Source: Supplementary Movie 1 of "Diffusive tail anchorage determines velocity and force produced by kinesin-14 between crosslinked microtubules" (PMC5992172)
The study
The authors use purified proteins, without cells, to test how the way the Drosophila kinesin-14 motor Ncd is anchored affects the velocity and force with which it acts on microtubules. They compare full-length Ncd crosslinking two microtubules with tail-less Ncd fixed to a surface or to a microtubule.

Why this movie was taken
It is the example of the statically anchored condition (gliding geometry). Truncated, tail-less, SNAP-tagged dimeric Ncd (Ncd∆tail) is held on a passivated glass coverslip by anti-SNAP antibodies. Fluorescently labelled microtubules are added with 1 mM ATP and viewed by fluorescence microscopy. The bright rods are microtubules; the motors are not shown in this single grey channel. The dye used in this movie is not stated. The view is a single panel with a printed clock running from 0 to 300 s, about 1 s per frame (301 frames). Scale bar 15 µm.

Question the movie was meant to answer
How do microtubules behave on a surface of statically anchored Ncd∆tail in ATP; do they move, and if so how fast, and does this depend on their length?

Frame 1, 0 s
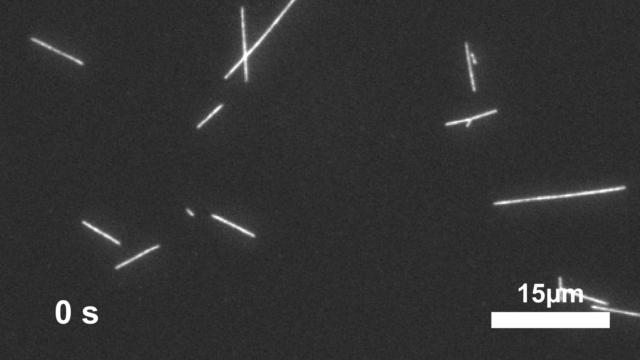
The system is a minimal motor assay: stabilised microtubules lie on a lawn of unlabelled, tail-less Ncd dimers, each held to the glass through its SNAP tag by an antibody. Ncd is a kinesin-14 that steps toward microtubule minus ends, and from other work it is non-processive: a dimer makes about one power stroke per encounter, then lets go. Continuous transport therefore needs several motors taking turns. With the motors fixed, their strokes should push each filament plus end first. In the full-length protein, the tail is a second, diffusible microtubule-binding site that can slip under load; here it is replaced by a rigid anchor, so the assay asks how fast the heads drive filaments when the anchor cannot give way, and whether motor number, which scales with filament length, matters.

At 0 s the microtubules are already captured by the surface: they are sharp and straight along their whole length, as expected if motors hold them at many points. They lie sparsely in all orientations, from a fragment of about 1 µm to one of about 17 µm, a useful range for testing length dependence. Some cross or touch. Polarity is unmarked, and a single frame cannot show whether they are moving yet.

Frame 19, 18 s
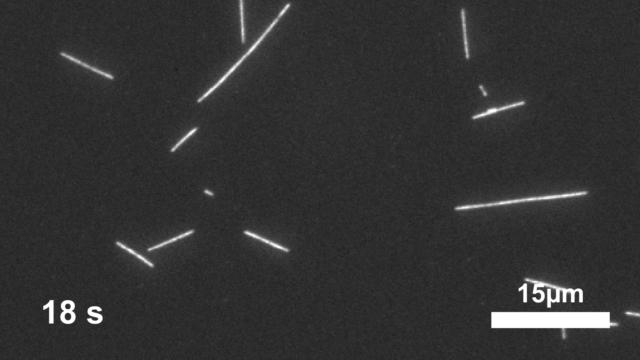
The anchored Ncd heads are hydrolysing ATP and driving every microtubule I can follow along its own axis. Both ends of each fully visible filament advance together at constant length, so this is gliding rather than growth or shrinkage, and headings differ between neighbours, ruling out flow. Each filament keeps its direction, as expected if polarity sets it; the leading ends are presumably plus ends.

Most cover 4–5 µm in 18 s, about 0.24–0.28 µm/s. The 17 µm filament (about 0.28 µm/s) and a 4–5 µm one (about 0.25 µm/s) move similarly, early evidence against strong length dependence. That fits motors that release quickly after their stroke and so do not hold each other back.

One 6–7 µm filament is the exception: it drops from about 0.25 to 0.13 µm/s at roughly 10 s. A short fragment that projected from its side has just swung into line along it, at about 8–10 s. The coincidence suggests that the fragment brakes it, but an unseen tether could do the same.

The roughly 1 µm fragment travels at comparable speed along a tight arc, swinging through roughly half a turn. Probably only one or a few motors hold it at a time, letting it swivel, whereas many attachments keep longer filaments on course. Crossing filaments slide past each other without visible stalling.

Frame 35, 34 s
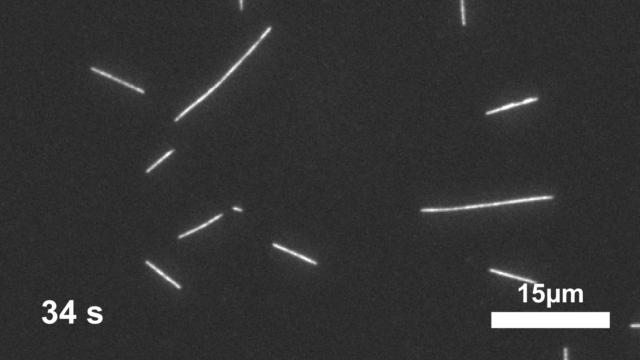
The anchored Ncd lawn keeps transporting filaments steadily, without visible reversals. Most lie at 0.24–0.28 µm/s, including a filament of about 5 µm (0.26) and the two longest (roughly 0.24 and 0.27), so length still does not order the speeds. The longest filaments bend gently toward their leading ends. Probably each free tip fluctuates before the next motor catches it, and the body follows that path.

The fragment of about 1 µm on the left pivots both ways as it travels, yet covers about 4 µm, consistent with few simultaneous attachments.

The 6–7 µm filament that slowed at about 10 s stays slow, at only about 0.11 µm/s. The short fragment lying along it shows as a brighter patch that advances to its leading end at nearly 0.3 µm/s over the surface. From about 26 s a second short fragment runs into the filament and swings into line by 30 s, making a second patch. The riders keep nearly normal speed while the filament crawls, so nearby motors are probably active. Drag from the riders, shared motors or a defective contact of the long filament could cause the slowness; the movie cannot distinguish these.

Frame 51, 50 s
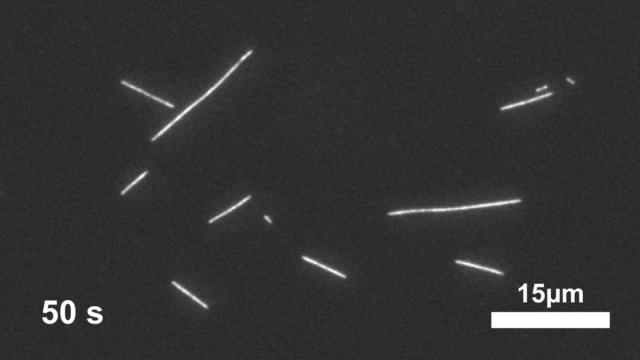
The anchored Ncd lawn keeps most filaments in a narrow speed band, about 0.25–0.27 µm/s, with no visible reversals. The two longest move at roughly 0.25 and 0.26, and filaments of 4–7 µm at 0.25–0.27, so transport remains nearly independent of length.

The fragment of about 1 µm in the left half makes similar net progress but turns from nearly in line with its path into a steep curve. This supports the earlier idea that few motors constrain its heading.

The slow filament loses the first of its two riders: the brighter patch at its leading end vanishes within 1 s, at 34–35 s, and a faint blur then drifts near the tip until about 38 s. The fragment has probably detached and floated off. The filament stays at about 0.12 µm/s, so drag from that fragment alone does not explain its slowness. The second rider splays from its side and advances along it at roughly 0.3 µm/s, so nearby motors seem active.

At 46 s a fragment of about 1 µm appears sharply about 3 µm beyond the tip, too far to have glided there, so it landed from solution. It may be the fragment that was lost 11 s earlier; its identity cannot be traced. It then moves off.

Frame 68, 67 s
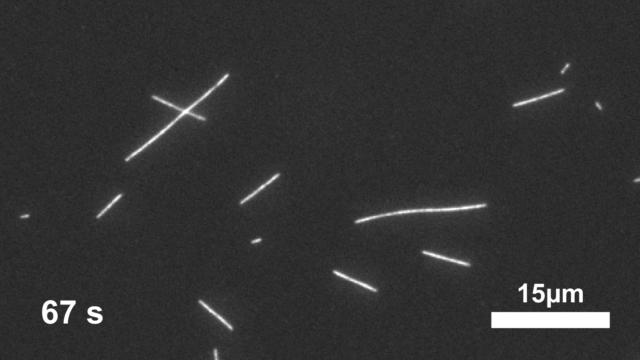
The anchored Ncd lawn drives nearly all filaments at the same rate, 0.24–0.28 µm/s, still without a clear length trend. The two longest glide at about 0.25–0.26 µm/s, like the 4–7 µm filaments. The roughly 1 µm fragment between them turns through more than 90°, yet its curved path also gives about 0.26 µm/s. Few attachments therefore seem to loosen its steering without reducing its speed.

From about 56 s, a 7 µm filament crosses the long one beside it, and neither slows nor deflects noticeably. Motors on either side of the crossing probably keep both moving while one lifts locally over the other; without tails, the motors have no second site to crosslink them.

The slow filament remains at about 0.1 µm/s even after its small companion swivels off its tip and glides away at roughly 0.23 µm/s. That makes drag from this overlying fragment an unlikely main cause, leaving a defect in the filament or its surface contact, though neither is visible.

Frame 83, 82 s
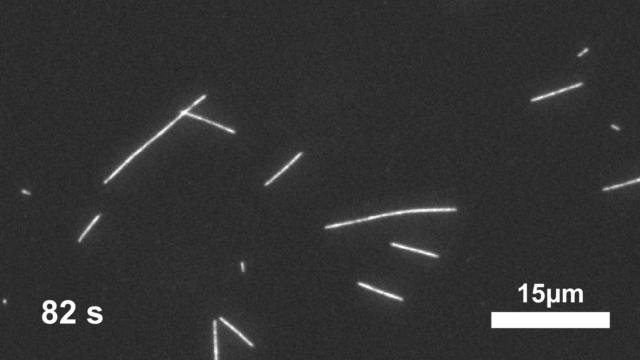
The most informative change is that the slow filament recovers: it creeps at about 0.1 µm/s until roughly 77 s, then both ends advance together at about 0.25–0.3 µm/s, its neighbours' speed. A permanent defect along the filament, the cause I favoured earlier, now looks unlikely. Something releasable was probably holding it back, such as an inactive Ncd head, a sticky surface patch or a cluster of faulty motors that it has finally slid off. The companion fragment had left before this interval, so the release need not be related to it.

Elsewhere the Ncd lawn keeps filaments at about 0.23–0.28 µm/s, with the two longest both near 0.26 and a 4–5 µm one also near 0.26, so length still makes little difference. The 7 µm filament has slid almost completely across the long one without either slowing, supporting weak or absent coupling at the crossing. The two roughly 1 µm fragments farther left again swing through large angles, while longer filaments hold course.

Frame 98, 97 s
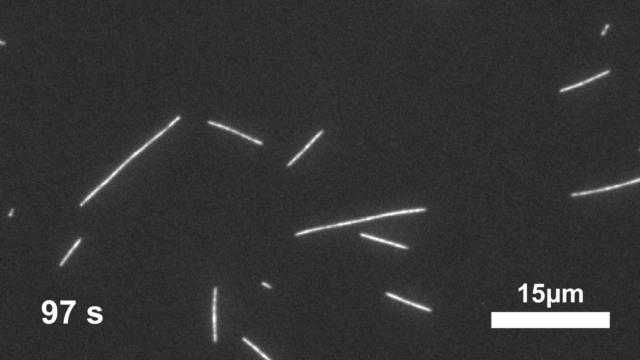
The anchored Ncd lawn is now working almost uniformly: filaments from about 1 to 17 µm all travel at about 0.25–0.28 µm/s. The two longest move at roughly 0.28 and 0.26, and 4–7 µm ones at 0.25–0.27. No filament lags, so the recovered one has stayed free, which fits a releasable tether better than permanent damage.

Two nearly parallel filaments of about 6 µm below the central long one glide in opposite directions at about 0.27 and 0.25. Each filament's own polarity therefore probably sets its direction, since the antibody-held heads can evidently push either way.

The central long filament's bend stays in place while the body slides through it and straightens, supporting the idea that successive motors keep it on the track laid by its tip. The 1 µm fragment below it swings from nearly perpendicular and then partly back, yet covers its path at about 0.26. The 7 µm filament clears the long one by about 90 s, and they separate without visible tugging.

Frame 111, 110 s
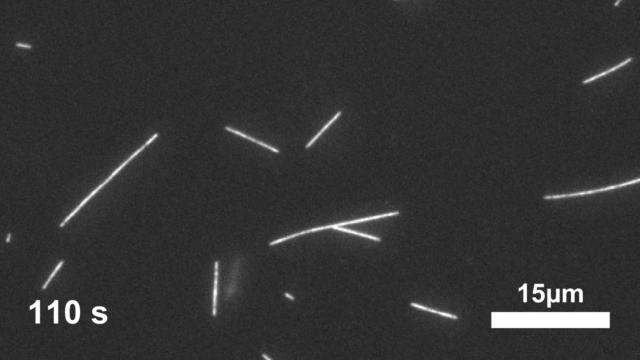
The anchored Ncd lawn keeps most filaments at about 0.24–0.28 µm/s, but one about 7 µm long, right of the left-hand long filament, briefly pauses. Both its ends almost stop from about 104 to 108 s and then restart near normal speed in the same direction, while its neighbours keep gliding. The cause is therefore local, probably a temporary tether such as an inactive head or sticky patch, as I suggested for the earlier slow filament. A 4 s release suggests such tethers vary in duration.

Beside the near-vertical filament, a microtubule hovers above the lawn. It is out of focus, first a spot and then a blurred rod that reorients within seconds, so Brownian motion, not Ncd strokes, probably moves it. This shows a filament reservoir in solution and supports landing as the source of the sudden arrival earlier; this one is not yet captured along its length.

A 6 µm filament's tip meets the central long one by about 108–110 s, with neither slowing so far.

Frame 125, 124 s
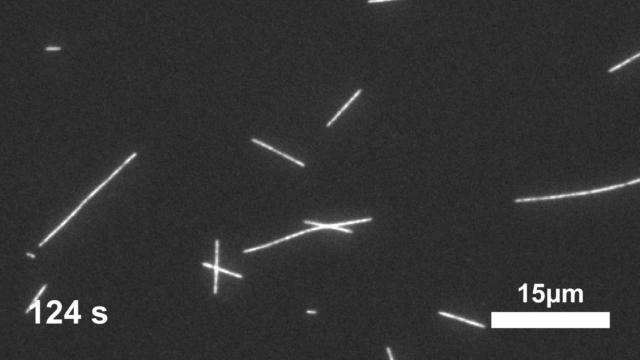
The Ncd lawn now captures the hovering microtubule and puts it to work. At 112 s one end is already sharp while the rest is still blurred and tilted; at 113 s the microtubule lies sharp and straight along about 5 µm, in a new orientation. Motors presumably caught one end first, and the rest swung down within reach of others in about 1 s. It glides at once, at about 0.28–0.30 µm/s, the speed of long-established filaments. Any start-up delay is therefore about a second at most, as expected if waiting Ncd heads bind as soon as the lattice comes within reach. This directly confirms landing from solution.

The newcomer then crosses the near-vertical filament without slowing. That filament moves at only about 0.19–0.20 µm/s, but did so before contact too, so the crossing is not the cause; mild local drag is possible.

The 6 µm filament is also crossing the central long one, both holding about 0.24–0.26. The filament that paused is back at 0.26, matching the left-hand long one, so length still does not order the speeds. The 1 µm fragments continue to swivel as they travel.

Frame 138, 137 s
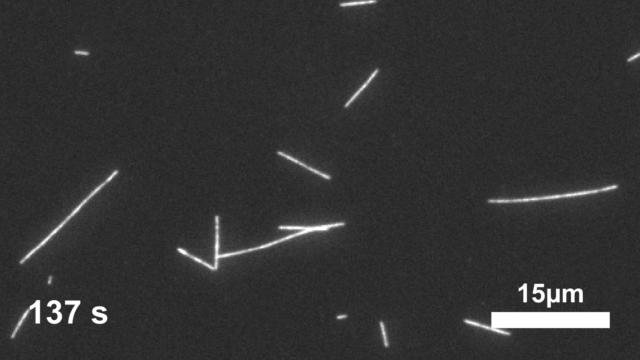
The crossings now show that Ncd-driven microtubules can steer one another without slowing. The 6 µm filament crossing the central long one swings by about 10° toward alignment with it, while both travel the same way at about 0.26–0.27 µm/s. It is still overlapping, so "passes over or under" earlier was premature. Probably steric contact, or where motors grip on each side of the crossing, causes this turn; tail-less Ncd offers no evident crosslinker.

The newcomer slides off the near-vertical filament's tail at about 0.27–0.29 while turning about 10°. The near-vertical filament speeds up to about 0.23 with the crossing still in place, supporting a mild, releasable local drag rather than the crossing as the cause of its slowness. The central filament's tip has just reached it.

The three longest filaments hold 0.25–0.27 and the short fragments about 0.28–0.30, a difference near measurement error. The leftmost 1 µm fragment swivels sharply within about 2 s without losing progress.

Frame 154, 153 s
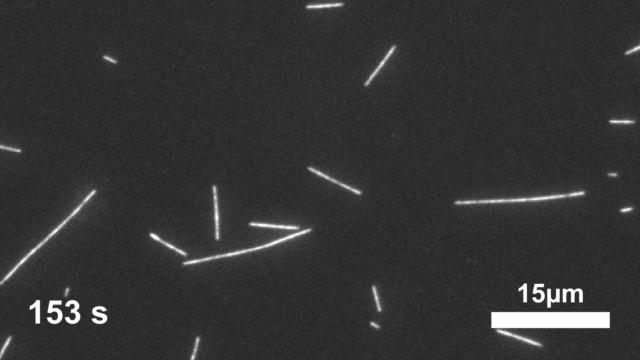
The Ncd lawn resolves the crowded crossing without binding any of the filaments together. The central long microtubule runs under or over the near-vertical one, then slips past the newcomer's retreating tail at about 145–148 s, holding about 0.27 µm/s throughout. The near-vertical filament clears it at about 0.24 and the newcomer keeps about 0.25. The 6 µm filament also separates, by about 150 s, at about 0.23–0.24. It now diverges from the central one, so the earlier turn toward alignment did not lead to bundling. Brief contact without capture fits tail-less Ncd, which lacks the second site needed to crosslink filaments.

The leftmost 1 µm fragment heads down, curves sideways and then moves up, roughly a U-turn. Its net progress is small, but its curved path, partly hidden by the clock, is near 0.3 µm/s, so this looks like steering freedom, not motor reversal.

The 17 µm filament at right (0.26) matches the 7 µm one (0.27), while other filaments range from 0.23 to 0.29 without length order.

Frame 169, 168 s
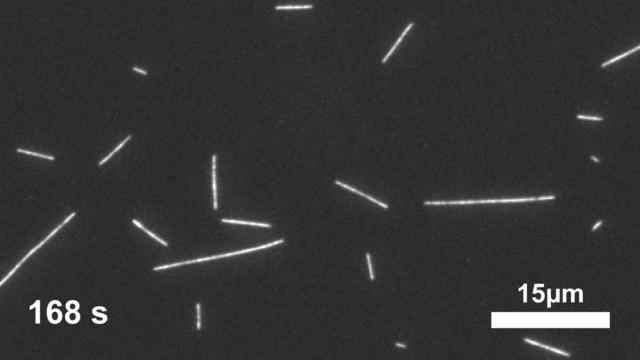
The Ncd lawn both gains and loses a microtubule here. The leftmost fragment of about 1 µm, which had made the U-turn, is sharp until 157 s, dims and blurs at 158 s and is gone at 159 s, while still clear of the clock, so it most likely detached. That is the expected cost of few attachments: if each non-processive dimer briefly lets go, a very short filament can be left with none and diffuse away.

Ahead of the left-hand long filament, a roughly 5 µm microtubule lands. It is a faint haze until 156 s and lies sharp along nearly its whole length at 157 s, but its leading end blurs again at 158–159 s before it settles flat at 160 s. The trailing end was presumably held throughout, while the leading end lifted until further motors caught it. The microtubule then glides at about 0.29 µm/s.

The near-vertical filament is back to 0.26, supporting releasable drag. The earlier newcomer instead slows to about 0.18 with nothing visible touching it. The long filaments hold 0.25–0.26 and several of 1–4 µm reach 0.27–0.29, at most a weak length effect.

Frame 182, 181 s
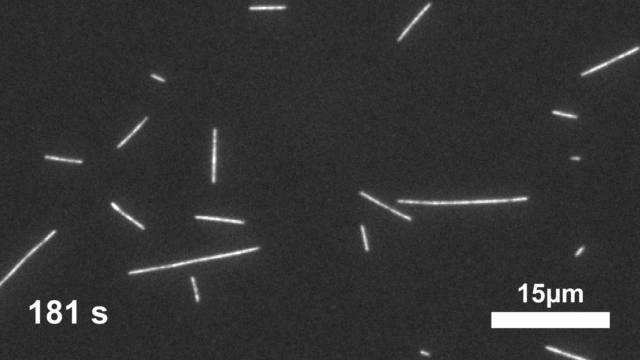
The anchored Ncd lawn keeps the whole population moving, with no landing, detachment or reversal visible in this interval. The three longest filaments hold 0.25–0.28 µm/s and most of 3–7 µm lie at 0.25–0.30, so the mean speed again hardly depends on length. No fully visible 5 µm filament is still as slow as 0.18, so the earlier newcomer's slowing has evidently passed, which fits another releasable drag.

The shortest filaments now scatter more. A fragment of about 2 µm and one of about 1 µm make only about 0.18 µm/s net with nothing touching them, while another of about 1–2 µm reaches 0.30. This weakens my earlier hint that short filaments might be slightly faster. With few heads attached, each weak motor, tether or gap in the lawn probably counts more, whereas long filaments average over many.

The 7 µm and long filaments at right now approach each other from nearly opposite directions. They remain about 1 µm apart, and neither slows.

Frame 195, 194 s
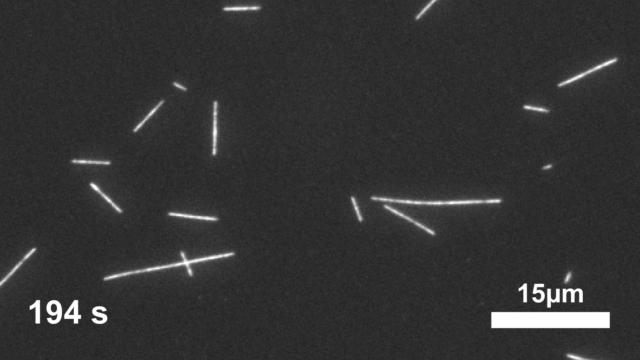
The anchored Ncd lawn lets filaments pass very close without one disturbing the other. At right, the 17 µm filament's tip and the tail of the oppositely gliding 7 µm one come within about 0.4 µm at 189–191 s but do not cross: the tail slides clear just before the tip reaches its line. Both hold about 0.25–0.27 µm/s without turning toward each other, so filaments this close show no visible attraction or capture.

A 3 µm filament does cross the central long one from about 188 s at a steady 0.27 µm/s, while the long one stays near 0.25. A pair of tail-less heads serving one filament evidently offers no lasting grip on the other. The short one leans a further 6–7°, but another of about 3 µm turns similarly while touching nothing, so contact need not be the cause; few attachments may be enough.

Filaments of 1–3 µm now mostly reach 0.27–0.30, with one still at about 0.23. The previous slow values near 0.18 were therefore transient. A slight speed advantage for short filaments remains possible, but one 5 µm filament at 0.23 shows that local variation is of similar size.

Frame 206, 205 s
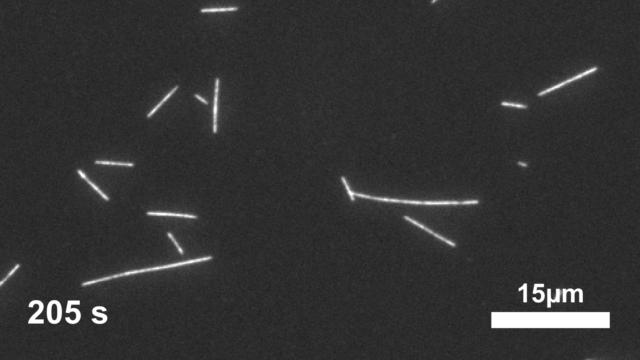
The anchored Ncd lawn lets the 3 µm filament leave the central long one at about 201–203 s without either slowing (about 0.27 and 0.26 µm/s), another crossing that ends without capture. The short filament turns roughly a further 10° during its exit, whereas the other 3 µm filament turns only about 3°. Contact may therefore have contributed this time, though sparse attachments remain an equally good explanation.

At right, the 17 µm filament's leading end curves as it glides and touches the other 3 µm filament's tail by about 203–205 s; both hold about 0.26. The bend began before contact, so the tip was probably steered by its own motors.

The roughly 1 µm fragment at right swivels by about 35° yet makes about 0.29 net, as does one of about 2 µm near the near-vertical filament. Most others hold 0.24–0.27, but one 5 µm filament manages only 0.21 with nothing visibly touching it. Any short-filament advantage thus remains no larger than this individual variation.

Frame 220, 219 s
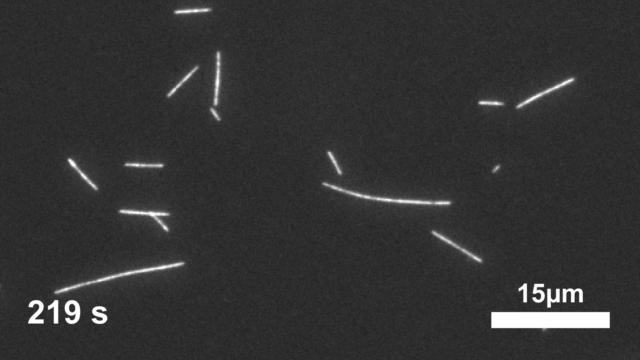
The anchored Ncd lawn keeps most filaments at 0.24–0.28 µm/s, including both long ones (about 0.26), but a filament of about 5 µm at left glides at only about 0.14. It moves slowly and steadily throughout with nothing visibly touching it, so a persistent local drag, such as an inactive head or sticky patch, is again likely. Length cannot be the cause, since another 5 µm filament nearby makes 0.27.

The 2 µm fragment that runs into the near-vertical filament drops from about 0.29 to about 0.18 net and turns some 20° toward it, emerging beside its tail. The near-vertical filament slows as well, from about 0.27 to 0.20 µm/s at roughly 212 s, while they touch. The two may brake each other, an exception to the earlier unslowed crossings, but an independent tether on the longer filament is as likely, since it has slowed before without contact.

At left, a 3 µm filament's tip meets a 6 µm one by about 217 s and turns about 10° toward alignment, with both near 0.24. The right-hand long filament's tip keeps curving after its short neighbour leaves, supporting steering by its own motors.

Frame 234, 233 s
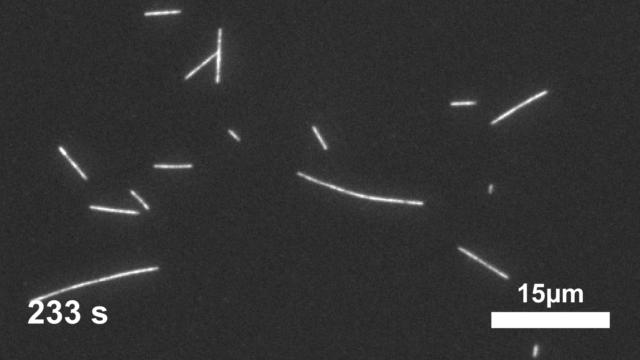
The anchored Ncd lawn begins to free the slow 5 µm filament: both ends creep at about 0.10 µm/s until roughly 226 s, then reach about 0.17, still below its neighbours. Acceleration at constant length without visible contact fits a weakening local drag. The brighter patch at its leading end could be a short overlying fragment, but the movie cannot show whether it matters.

The 3 µm filament swings a further 10° or so toward alignment while crossing the 6 µm one, then swings back and separates by about 231 s. They average about 0.26 and 0.28, so contact steers it briefly without capture or net slowing. The 2 µm fragment recovers to about 0.26 after leaving the near-vertical filament, supporting contact as its earlier hindrance. That filament now makes only about 0.20, slow before another tip reaches it near 231 s.

At right, the free 1 µm fragment slows sharply after about 224 s. The longest filaments hold about 0.25, so short ones vary more without being consistently faster.

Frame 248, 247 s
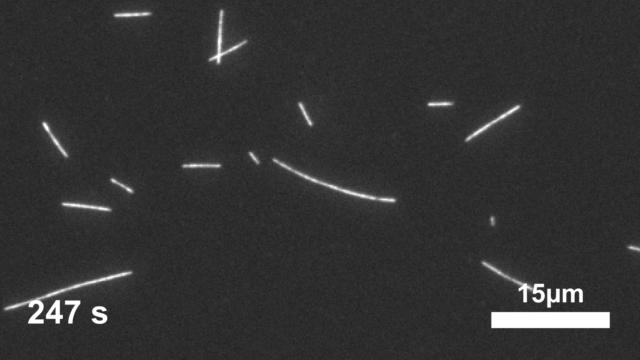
The anchored Ncd lawn has restored the slow 5 µm filament to about 0.27 µm/s at constant length. Its bright leading patch persists through most of the recovery, making drag from an overlying fragment an unlikely main cause and again favouring a releasable tether. The 1 µm fragment at right likewise regains about 0.29.

The filament whose tip met the near-vertical one crosses at about 0.26 and turns roughly 10° away from alignment, so contact does not always align filaments. The near-vertical one makes only about 0.17; because it was already slow, local drag remains likely, though the crossing may add some.

After separating from the 6 µm filament, the 3 µm filament turns another 15° or so without visible contact, at about 0.21. Sparse attachments alone may therefore explain its earlier turns. Another 3 µm filament also makes about 0.21, while the 7 µm one behind it reaches 0.29 and the longest hold 0.24–0.25, leaving no consistent length trend.

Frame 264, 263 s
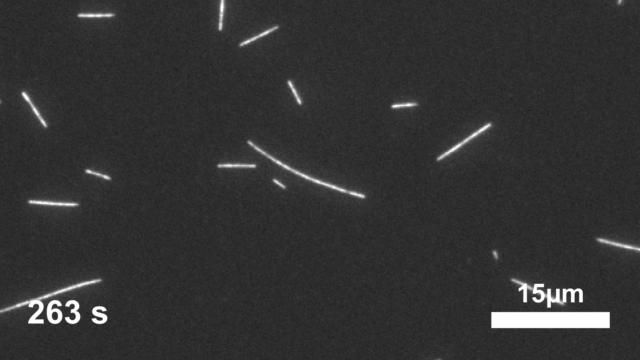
The anchored Ncd lawn brings the near-vertical filament back up to about 0.26 µm/s. It is already moving faster by about 250 s, while the other filament still crosses its tail, and they separate by about 255 s. Local drag therefore explains most of its slowness better than the crossing does. The crossing filament keeps about 0.27.

A middle 3 µm filament now does the opposite. It covers about 0.3 µm/s until roughly 252 s, then drops to about half that with nothing touching it, probably meeting a tether or a gap in active motors. The left 3 µm filament stays near 0.21 and turns about 15°, while the right one reaches 0.28. Same-sized filaments thus differ through local contacts, not length.

The 1–2 µm fragment passes within about 1 µm of the tip of the 17 µm filament that came in from the right and now lies in the centre. They go opposite ways, the fragment at about 0.28 and the long one at 0.24. The right-hand 1 µm fragment swivels by about 60° between 252 and 255 s, in sharp focus, yet makes about 0.27. The formerly tethered 5 µm filament stays free at about 0.28.

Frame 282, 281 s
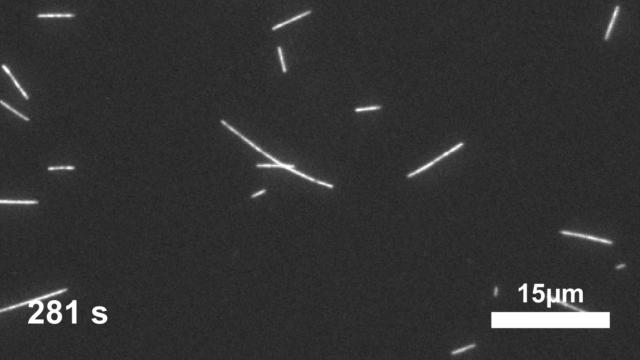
The anchored Ncd lawn keeps nearly uniform transport: filaments from about 1 to 17 µm average about 0.23–0.29 µm/s. One brief exception is the 5 µm filament that had crossed the near-vertical one. It almost stops at about 276–279 s, at constant length and touching nothing, then resumes; another short-lived tether is likely. The middle 3 µm filament, slowed earlier, returns to about 0.25 by roughly 269 s, and the left one rises to about 0.26 while turning nearly 20°. These recoveries fit temporary tethers or gaps in active motors rather than a property of short filaments.

The 1–2 µm fragment below the 17 µm filament in the centre almost escapes. It turns slowly until 266 s, goes dim and out of focus at 267 s, and is sharp again at 268 s in a new orientation, roughly 90° further round. Its motors apparently let go of most or all of it, Brownian motion reoriented it, and the lawn caught it again within about a second. It then glides along the new heading at about 0.27. This turn is loss and recapture rather than steering by strokes, and needs no motor reversal.

A 5 µm filament meets the long one at about 272 s and slides across without turning, at about 0.27–0.28, while the long one keeps about 0.24–0.25. This contact neither steers nor brakes them, so far.

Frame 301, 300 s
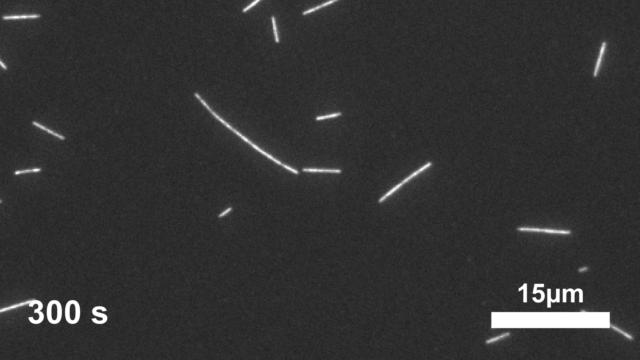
The anchored Ncd lawn ends the movie still driving every trackable filament, mostly at 0.22–0.29 µm/s and without visible reversals, so there is no obvious ATP or motor exhaustion over 300 s. The 5 µm filament slides off the tail of the almost oppositely gliding 17 µm filament between 297 and 300 s. It makes about 0.31 and the long one 0.25, and the short one barely turns. This contact neither brakes nor captures them, as expected without tails. The long filament's leading end steers aside by roughly 10°, while its body straightens behind the old bend.

Length still does not order the speeds: the 1 µm fragment at right makes about 0.25, a middle 3 µm filament 0.27, another 3 µm filament near the upper edge only 0.20, and 7–8 µm ones 0.25 and 0.29. Rigidly held heads thus give a shared speed near 0.26 µm/s. Attachment number probably affects steering, retention and local variability more than mean velocity. Force and the role of the tail remain untested here.

